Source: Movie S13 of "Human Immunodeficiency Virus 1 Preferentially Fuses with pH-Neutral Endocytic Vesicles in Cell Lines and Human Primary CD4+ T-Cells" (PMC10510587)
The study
The authors label HIV-1 pseudoviruses with three fluorescent markers and track single particles on living HeLa-derived cells, a CD4+ T-cell line and primary human CD4+ T-cells, to find where viruses fuse.

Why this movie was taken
It is an example from the CEM-CCR5 human T-cell line, with pseudoviruses carrying the CCR5-using JRFL envelope protein (JRFLpp). Red is iCherry, a viral content marker that leaves the particle if a fusion pore opens. Green is EcpH-ICAM1, a pH sensor on the viral surface that is quenched at low pH. Blue is DiD, a viral membrane dye that is diluted if it spreads into a large membrane. An arrow marks the particle of interest. Viruses were bound in the cold, then warmed to 37 °C. Frames are maximum projections of confocal stacks, taken every 18–35 s (exact interval for this movie not stated). The clock starts at 0 min. Scale bar 2 µm. Channels may also be shown separately later (unsure).

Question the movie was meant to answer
Does each of the marked particle's three signals change over time, and does the particle move?

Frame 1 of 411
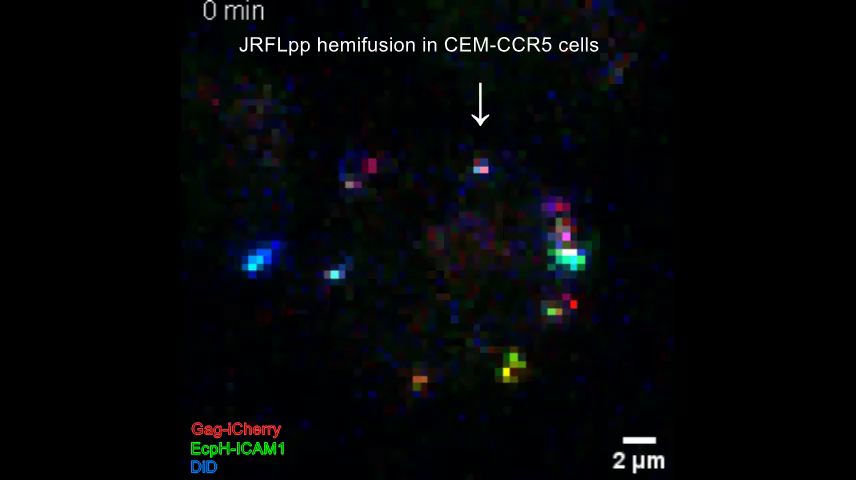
The HIV-1 pseudoviruses sit on living CEM-CCR5 T-cells at the start of entry, synchronised by binding in the cold and then warming. The cells carry no label, but several particles lie along a rough ring about a T-cell's width across, probably marking the edge of one cell. From other work, JRFL Env binds CD4 and then CCR5, and its gp41 subunit refolds to pull the two membranes together. The outer lipid leaflets can merge first (hemifusion), and a pore may or may not follow.

The three markers separate these steps. DiD loss would mean viral lipid spreading into a large membrane such as the plasma membrane. iCherry loss would mean an open pore releasing content. EcpH-ICAM1 dimming would mean acid around the virus, as in an endosome. Because ICAM1 spans the viral membrane, hemifusion alone should not let it escape.

The marked particle, at the upper edge of the presumed cell, still carries iCherry and DiD, with a weaker EcpH contribution, so it shows no sign yet of lipid or content transfer. Neighbours differ widely in marker ratio, some rich in DiD and others nearly lacking it, probably from uneven labelling or clustering. The caption calls this event hemifusion, but one frame cannot test that.

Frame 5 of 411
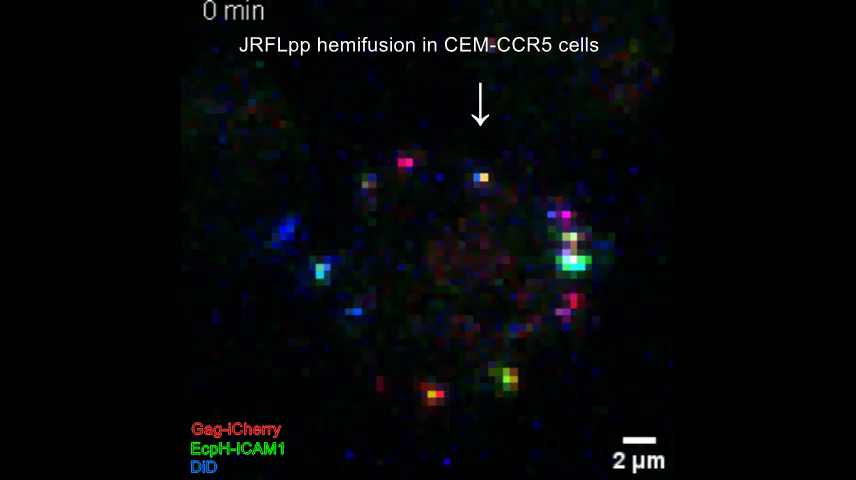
The marked pseudovirus is still in a pre-fusion state: in the roughly one minute or less that has passed (the clock still reads 0 min), it keeps iCherry, EcpH-ICAM1 and DiD together. EcpH looks stronger relative to DiD than at the start, but all its signals dip and recover within these few frames, so I read this as flicker. Nothing here suggests an open pore, lasting lipid dilution or acidification. It shifts by only about half a micron, as expected of a virus tethered to receptors on a living, shifting T-cell surface.

Neighbours are more mobile. The cluster on the far side of the cell edge stays put, whereas the DiD-rich group outside the ring jumps by a few microns, probably because it is loosely attached or carried by another cell. That group also loses most of its EcpH contribution while keeping DiD. Acidification could do this, but so could particles separating or leaving the imaged volume.

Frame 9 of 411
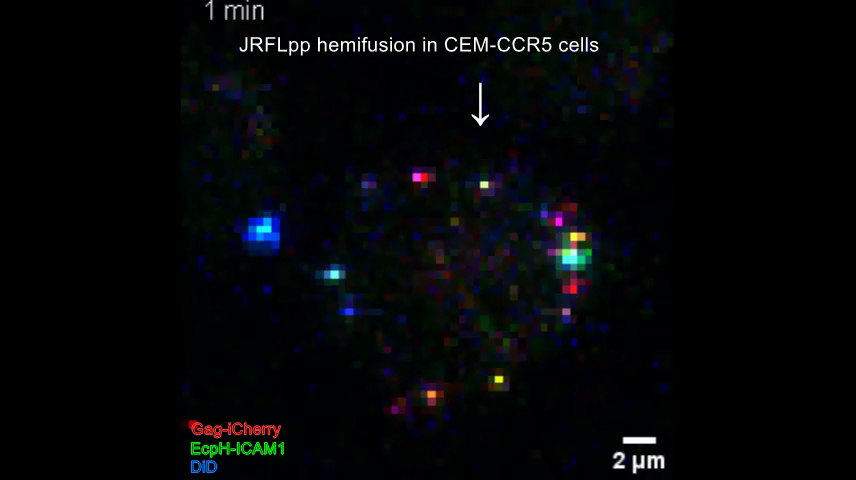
The marked pseudovirus remains intact and bound near the T-cell edge at 1 min. iCherry, EcpH-ICAM1 and DiD still overlap in one compact spot, so its content has not escaped and its surface has not clearly acidified. DiD makes up a smaller share than before, but the marker balance swings between consecutive time points, so this is not yet evidence of lipid mixing. The virus moves only about 0.4 µm, while an iCherry-rich neighbour on the same edge moves over 1 µm; this probably combines receptor-tethered motion with shifting of the cell surface.

The DiD-rich group outside the ring brightens and regains EcpH in its core. That weakens my earlier suggestion of acidification and favours particles regrouping or moving through the imaged volume. Another particle, rich in iCherry and EcpH, appears briefly beyond the far edge and then vanishes whole, as a loosely attached or free virus drifting away would, rather than one releasing only its content.

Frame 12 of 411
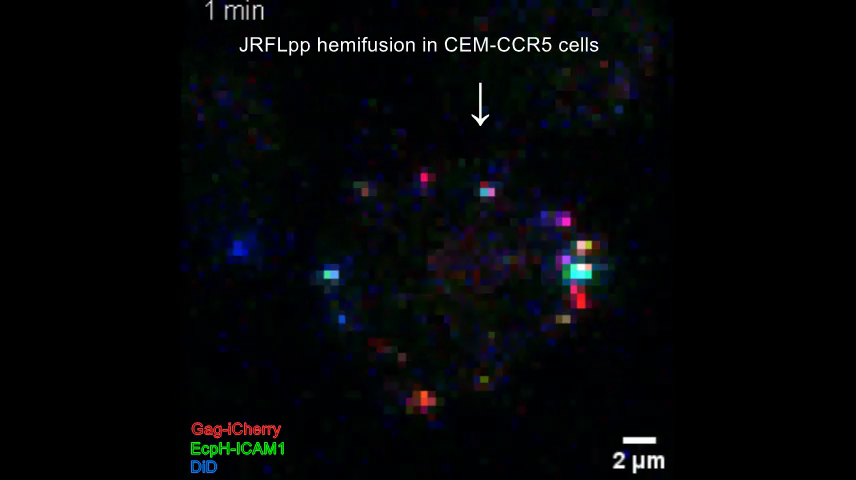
The marked pseudovirus still shows no lasting fusion step. DiD's share rises again at the spot, reversing the drop noted earlier, whereas lipid lost into a plasma membrane would not be expected to return. iCherry and EcpH-ICAM1 are still present, so there is no sign of content release or sustained acidification. The markers now peak in adjacent pixels, probably because the virus moved while its channels were being recorded, rather than because its components separated.

It moves about 0.5 µm. Particles on the far edge shift roughly 0.5–1 µm in a similar direction, and those on the lower edge slide along the presumed cell margin. This partly shared drift suggests that the T-cell surface is deforming or turning and carrying bound viruses with it, rather than each virus moving alone.

Outside the ring, the DiD-rich group moves almost 2 µm and loses both DiD and its EcpH core. That joint loss fits departure from the imaged volume better than acidification, which should spare DiD.

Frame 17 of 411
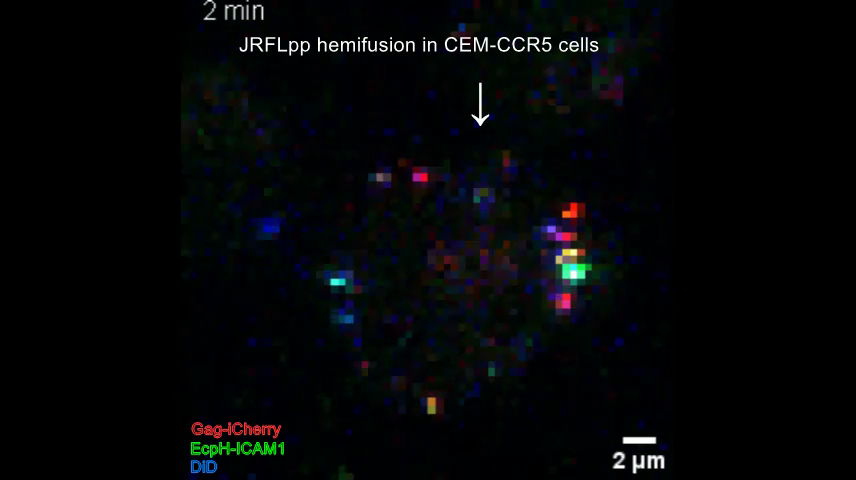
The marked pseudovirus dims in all three markers by 2 min, a pattern that fits neither hemifusion nor pore opening alone. Just before, EcpH-ICAM1 strengthened relative to DiD while iCherry stayed bright, so there was no acidification. Now only a faint mixed signal remains within about 0.3 µm of its last position. Hemifusion should spare iCherry and EcpH, and a pore alone should not remove EcpH at neutral pH. Probably the virus has moved partly out of the imaged volume; recovery would support this, whereas lasting loss would suggest detachment or a real change.

DiD's share also falls in the neighbouring EcpH-rich cluster, which still has DiD at its core, so marker ratios are shifting in more than one place. An iCherry-rich particle appears above that cluster, and another virus slides over 1 µm along the near edge. The DiD-rich group outside the ring vanishes, then returns about 2 µm closer to the cell, supporting the departure explanation.

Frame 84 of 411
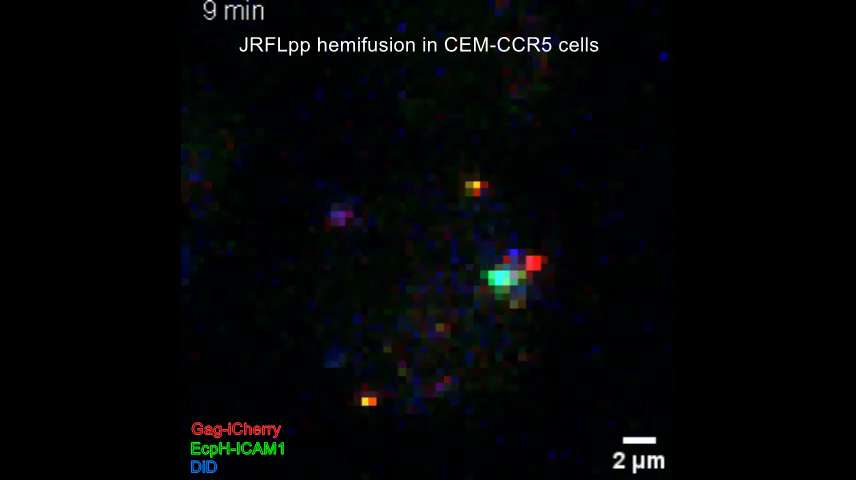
The marked pseudovirus probably hemifuses between about 2.3 and 3.7 min. At 2.3 min it brightens again with DiD still near its starting strength, so the triple dimming was at first reversible. It then fades in all markers for about a minute. When a particle brightens under the authors' arrow at 3.7 min, its iCherry is back at the starting level but DiD has fallen to about a sixth or less, and it stays there to 9 min. Lipid spreading into a large membrane while content stays inside fits hemifusion at the plasma membrane. In this same T-cell line, JRFL particles more often showed DiD loss with content retained than full fusion in endosomes (PMC3297528). A neighbour on the same edge keeps its DiD, so bleaching alone is an unlikely cause.

The switch happens while the virus is faint, and a second faint iCherry spot lies within 3 µm, so replacement by another virus is not excluded. The arrow stays over the DiD-poor particle until about 5.5 min, so the authors treat it as the same virus. EcpH dips near 4.3 min and recovers by 5 min, so there is no lasting acidification.

The EcpH-rich cluster moves about 4 µm inward and briefly blurs, probably carried by a reshaping T-cell.

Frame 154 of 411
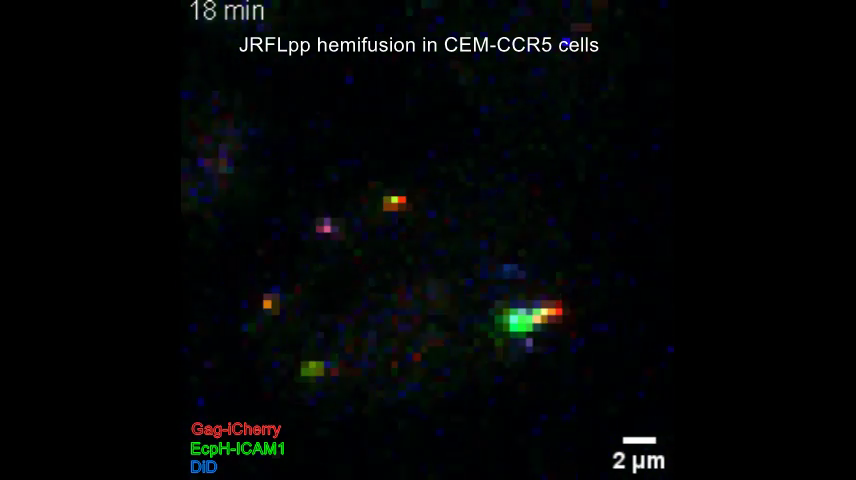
The marked virus remains hemifused without an open pore to 18 min. One particle with iCherry and EcpH-ICAM1 but little DiD can be followed through nearly every image from 9 to 18 min, so its identity over this stretch is good. Lost lipid that does not return for over 14 minutes supports dilution into a large membrane, and steady iCherry argues against a pore. A neighbour on the same upper edge keeps DiD beside its iCherry, so general bleaching is an unlikely cause. The virus fades for under a minute at 16–17 min, in iCherry as well as EcpH, then returns in both, which fits a brief departure from the imaged volume rather than an acidic compartment.

It slides about 5 µm along the presumed cell edge. Viruses elsewhere on the ring also move, including an iCherry- and EcpH-rich one that travels along the opposite margin, so the T-cell is probably reshaping or turning and carrying hemifused and unfused particles alike.

The EcpH-rich cluster loses EcpH and DiD together more than once, near 13.5, 14.5 and 16.5 min, and regains both each time. That fits repeated movement out of the imaged volume better than acidification.

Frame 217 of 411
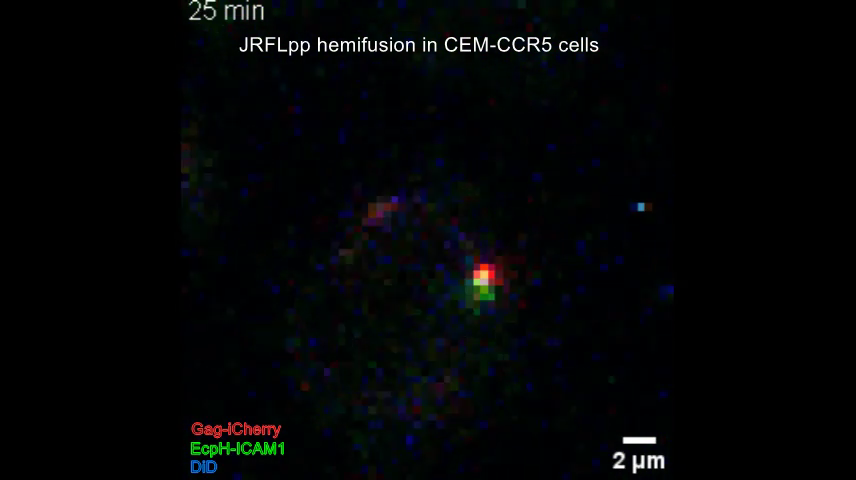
The marked virus stays hemifused without an open pore until 22.5 min, then fades from view. Up to then one particle with iCherry, EcpH-ICAM1 and little DiD can be followed along the upper T-cell edge in nearly every image. At 22.8 min it dims to a faint smear in both remaining markers. A similar faint smear lies at the same place at 24 min and nothing clear remains by 25 min. Loss of iCherry and EcpH together is not what a pore or acid alone would give, so the virus has probably moved out of the imaged volume.

At 23 min another bright iCherry- and EcpH-rich particle with little DiD appears about 5 µm away, beside the neighbour that keeps DiD, and then slides down that side of the cell. It is probably a different virus: the marked one would have had to jump that distance in about half a minute while its neighbour moved little. The iCherry left on the upper edge at 25 min comes with DiD and so probably belongs to that neighbour.

The EcpH-rich cluster lies about 3 µm farther inward. Its EcpH and DiD drop together by more than half within the 23rd minute, recover at 24 min and weaken again at 25 min while iCherry persists. Such rapid reversal suggests that its particles turn or change depth on the reshaping T-cell rather than settling into an acidic endosome.

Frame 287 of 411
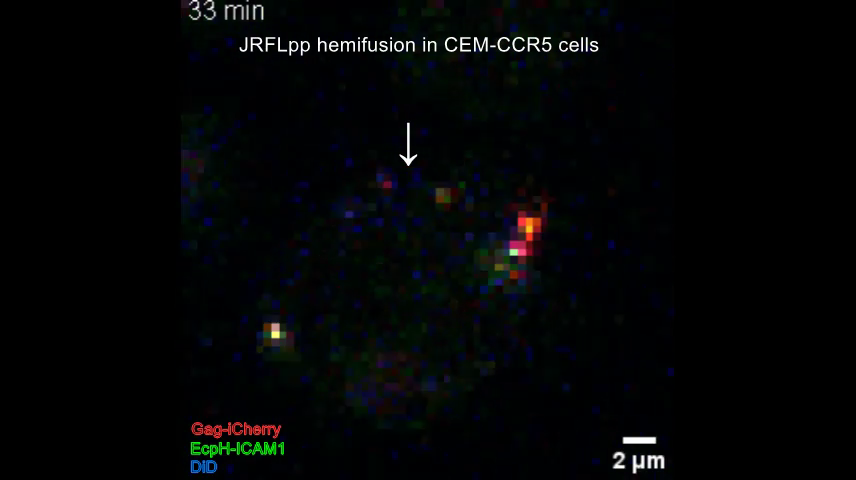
The marked virus most likely comes back into view still hemifused, its content not released. After about four minutes out of sight, an iCherry- and EcpH-ICAM1-rich particle with almost no DiD brightens at 27.7 min on the upper T-cell edge, within about 1 µm of where the marked virus was last bright. The authors' arrow returns over it at about 28 min, so they take it to be the same virus. Its iCherry is about as strong as before the gap, so the 25 min fading was loss from view rather than pore opening, although the gap keeps identity from being certain.

It stays under or near the arrow to 31 min, vanishes, and brightens again at 32 min with strong EcpH, which means near-neutral surroundings. It then slides nearly 2 µm along the cell edge within a minute. By 33 min iCherry and EcpH dim together, which again fits a change of depth better than fusion or acidification.

A neighbour on the same edge still carries DiD, and the EcpH-rich cluster regains strong DiD at 32 min, again arguing against general bleaching. The cluster stretches and its marker balance reverses as its particles rearrange on the cell margin, so its inward shift probably reflects the margin moving rather than uptake.

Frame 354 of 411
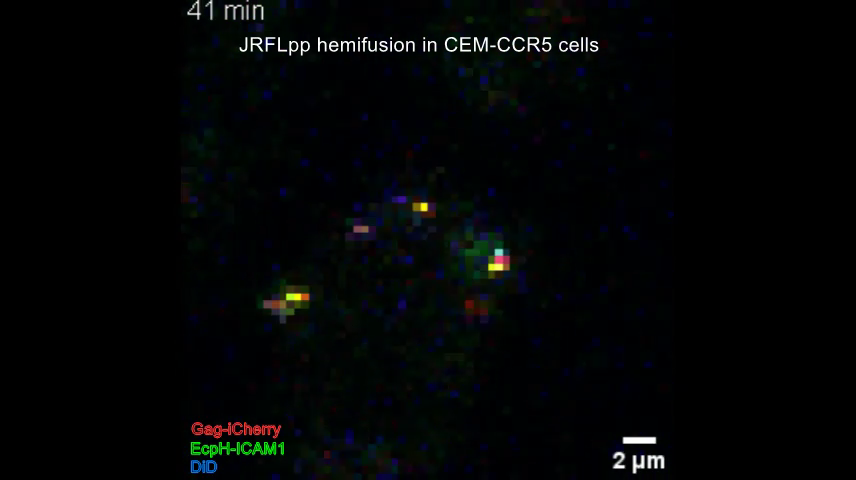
The marked virus still looks hemifused without a pore through 41 min. The authors' arrow disappears at about 34 min, but the particle brightens again near that site at 34 min with strong iCherry and EcpH-ICAM1 and little DiD. It can then be followed in almost every image to 41 min. The joint dimming at 33 min was therefore probably loss from view, and the content was retained. It fades twice more, near 38 and 39.5 min, each time in both markers and for under a minute. EcpH weakens to less than half of iCherry near 40 min and is strong again by 41 min, arguing against lasting acidification.

A pair on the opposite margin is also rich in iCherry and EcpH with little DiD, so this marker pattern alone cannot identify the virus; its continuous path along the upper edge is the better evidence. The cluster still contains DiD, again arguing against complete bleaching.

From 40 to 41 min the upper particle moves nearly 4 µm inward while the opposite pair moves about as far toward it, as if the T-cell were retracting or turning beneath its bound viruses.

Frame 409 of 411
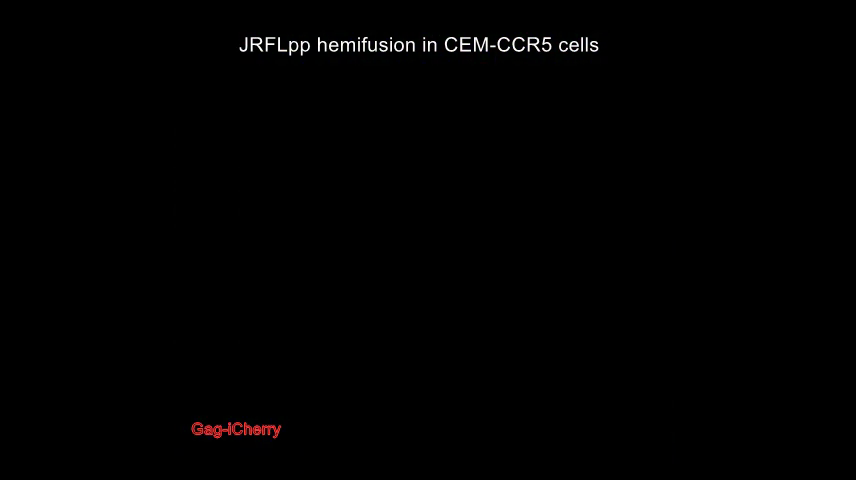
The recording ends at 47 min with the marked virus, or the particle that best matches it, still showing no sign of an open pore; the blank frame is the end of the image series, not viral signal loss. Apart from about half a minute near 41.5 min when it nearly disappears, this particle can be followed to the end with iCherry and EcpH-ICAM1 and little DiD, as expected of lasting hemifusion. EcpH weakens sharply relative to iCherry near 46 min, when iCherry also dims, but returns and is strong again at 47 min, so lasting acidification is not seen. In the last half minute a second iCherry- and EcpH-rich particle, with some DiD, appears on the upper edge, so more than one virus there could be mistaken for the marked one.

The EcpH-rich cluster is bright in EcpH for most of this time, with DiD and iCherry still present, so its exposed viruses sit near neutral pH.

By 45 min the upper particle and the opposite pair lie about 5–6 µm from their 41 min positions, in opposite directions, then draw back together by 47 min, while the cluster moves about 3 µm. The inward movement noted earlier was therefore reversible, probably reflecting a T-cell repeatedly reshaping or turning beneath its bound viruses.

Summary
HIV-1 Env engages CD4 and CCR5, then gp41 refolds to pull the viral and cell membranes together. From other work, merger can stop at hemifusion, where lipid mixes but no pore opens. The marked pseudovirus keeps iCherry, EcpH-ICAM1 and DiD to 1.7 min, dims in all three at 2 min, and briefly recovers them at 2.3 min. After another faint minute, a particle at the same site shows iCherry at its starting level but almost no DiD by 3.7 min, as expected if viral lipid had diluted into the plasma membrane without content release. This DiD-poor particle can be followed to 22.5 min, is lost until 27.7 min, and is then seen for most of the time to 47 min. EcpH dips but repeatedly recovers, so lasting acidification is not seen. The unlabelled T-cell probably reshapes or turns throughout, moving bound viruses by several microns. The cluster's EcpH and DiD persist to 47 min. The final blank frame contains no biological information.

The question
Largely answered, with a caveat about identity. DiD changes most: it is near full strength at 2.3 min (frame 19) and at about a sixth or less of its starting level from 3.7 min (frame 32) onward. iCherry is retained, so no pore opening is detected. EcpH fluctuates without a sustained drop, consistent with near-neutral pH most of the time. The virus moves: its path is about 1.6 µm in the first 1.4 min, then about 5 µm along the cell edge between 9 and 18 min. Hemifusion is therefore the best reading, and it matches the caption. The DiD loss happens while the virus is faint, between 2.3 and 3.7 min, with another faint iCherry spot nearby, so that is one weak link. The 23–27.7 min gap is the other; a bright particle at 23 min (frame 199) is probably a different virus. The authors' arrow covers the DiD-poor particle to about 5.5 min and again at 28–34 min, which supports one identity.

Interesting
First, the hemifused state may last over 40 minutes without an open pore. In this same T-cell line, JRFL Env on another viral core gave 29 apparent surface hemifusions against 7 endosomal fusions among 1,238 particles (PMC3297528), so a stalled event at the surface is not unusual. Confidence is moderate. The cause is not shown: too few Env–CCR5 complexes, or a T-cell surface that restricts pores, are guesses. Chlorpromazine relieved an experimentally imposed hemifusion block in other cells (PMC2887473) and could test whether content is then released; varying CCR5 could test the cause.

Second, some lower-edge particles already carry iCherry and EcpH with little DiD at 0 min, when cold binding should have blocked fusion. They probably took up little dye, so low DiD alone does not prove hemifusion, and one could have replaced the marked virus. Confidence is fairly high for the pattern. Faster tracking through the faint minute and dye measurements on cell-free viruses would test this.

Third, viruses on opposite edges move apart and back together by several microns, up to 5–6 µm, at 41–47 min, suggesting that cell reshaping carries them. Confidence is moderate. A cell-membrane label and actin inhibition would separate this from individual virus transport.

